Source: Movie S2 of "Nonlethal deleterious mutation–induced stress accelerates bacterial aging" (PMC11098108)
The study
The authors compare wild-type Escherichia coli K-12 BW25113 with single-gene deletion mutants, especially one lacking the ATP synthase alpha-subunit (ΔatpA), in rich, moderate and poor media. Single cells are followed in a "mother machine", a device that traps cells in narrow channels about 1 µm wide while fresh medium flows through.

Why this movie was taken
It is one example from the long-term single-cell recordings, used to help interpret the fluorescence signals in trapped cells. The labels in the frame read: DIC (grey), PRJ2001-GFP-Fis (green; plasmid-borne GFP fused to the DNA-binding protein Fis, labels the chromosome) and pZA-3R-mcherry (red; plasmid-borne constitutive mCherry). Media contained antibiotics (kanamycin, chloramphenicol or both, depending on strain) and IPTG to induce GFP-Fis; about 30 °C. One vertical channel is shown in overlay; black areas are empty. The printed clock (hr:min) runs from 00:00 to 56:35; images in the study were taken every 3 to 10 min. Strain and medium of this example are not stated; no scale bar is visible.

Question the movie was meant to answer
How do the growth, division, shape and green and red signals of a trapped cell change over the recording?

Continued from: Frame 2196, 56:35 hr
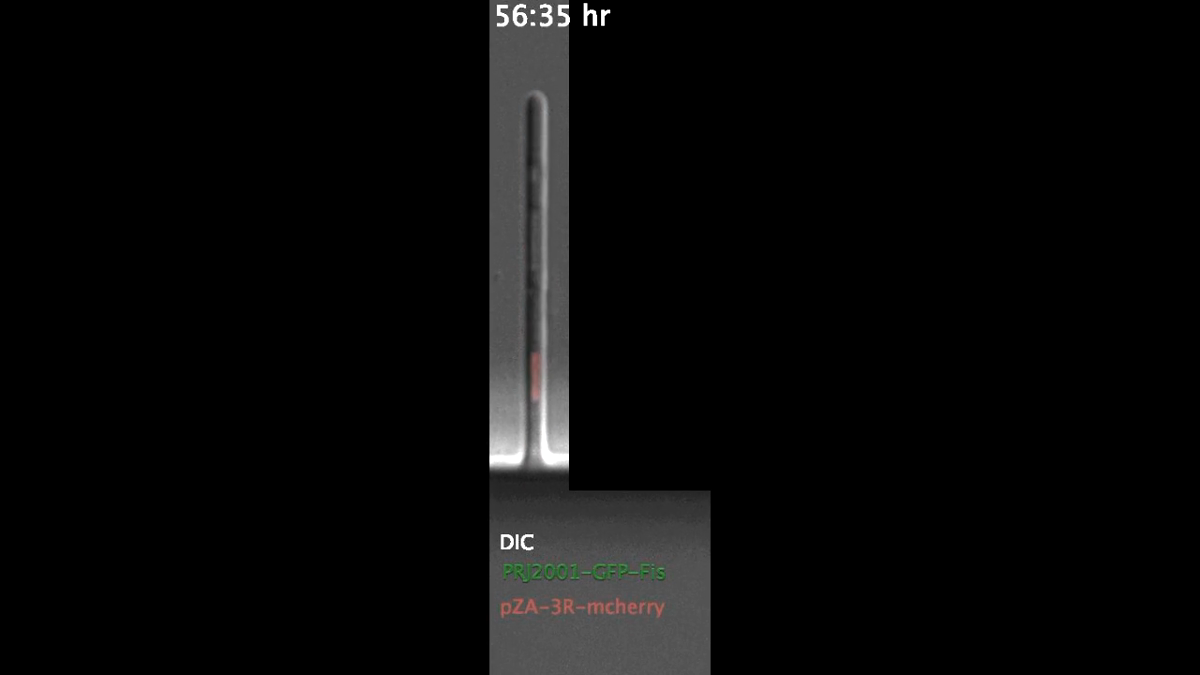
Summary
The closed-end E. coli lineage acts as a source: it grows, segregates nucleoids and divides, pushing descendants to the mouth, where flow removes them every 10 to 25 min. The cells stay mostly short rods until 54:15. The file doubles in about 55 to 80 min for most of the recording, about 50 to 55 min from 46 h, and about 40 min after GFP-Fis is lost. From 50:10 to 54:10 the closed-end cell divides seven times, about every 40 min.

mCherry rises by 05:00, fades from about 13 to 16 h, stays low until 22 h and recovers by 24 h. These slow changes are real; drops lasting one image (09:30, 27:20) are acquisition faults. Low-mCherry descendants then replace the file by 33:15, and high-mCherry cells refill it by 37:20 and again by 42:35. GFP-Fis disappears from the inner cells by 49:15, and its last bright carrier is gone by 50:35. mCherry returns by 52:20-53:40.

After the "last division" (54:10-54:15), neighbouring cells elongate several-fold without dividing. Between 56:15 and 56:25 most of the long innermost body abruptly loses mCherry, consistent with lysis. One dim mCherry-containing compartment remains at 56:35.

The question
The movie answers this largely for one lineage. Growth and division are clear: steady elongation with paired nucleoids (09:05-09:50), division at the closed end (44:20-45:05), then faster, regular divisions (50:10-54:10). Shape stays rod-like until terminal elongation (54:15-56:15), more than sixfold in two hours, followed by lysis (56:25). GFP-Fis marks nucleoids for about two days, then is lost from the inner lineage (48:35-49:15), while mCherry fluctuates in inherited states, recovers and vanishes at lysis.

Focus, exposure and display cut-off limit absolute brightness, especially GFP-Fis at 39-43 h. One channel of unstated strain and medium cannot show what ΔatpA, nutrients or age do to lifespan.

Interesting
1. Neighbouring cells hold sharply different mCherry levels, and growth spreads each state outward at the file's own doubling rate (33:05, 40:45). Reversible, inherited changes in plasmid copy number or expression could cause this. I am confident of the inheritance, not the cause. Test: compare chromosomal mCherry with plasmid mCherry while counting plasmids in single cells.

2. Cells without visible GFP-Fis keep growing for about seven hours, faster than before, and mCherry returns. The GFP-Fis plasmid may be lost or silenced, relieving a burden, with inherited resistance protein protecting descendants. Confidence is high for the faster growth, moderate that the plasmids behave separately, low on loss and burden, since growth had begun to quicken earlier. Test: add a DNA stain, recover cells for plasmid PCR, and withdraw IPTG to see whether growth quickens without plasmid loss.

3. Death follows an abrupt switch from regular 40 min divisions to filamentation in neighbouring relatives, without slowing of growth, and one sealed compartment outlasts the lysis. This points to a division or envelope fault rather than gradual decline. Confidence is high for abrupt mCherry loss, low for the trigger. Test: image FtsZ, an SOS reporter and a membrane-integrity dye across many lineages, varying antibiotic and using ΔsulA or prophage-deleted strains.

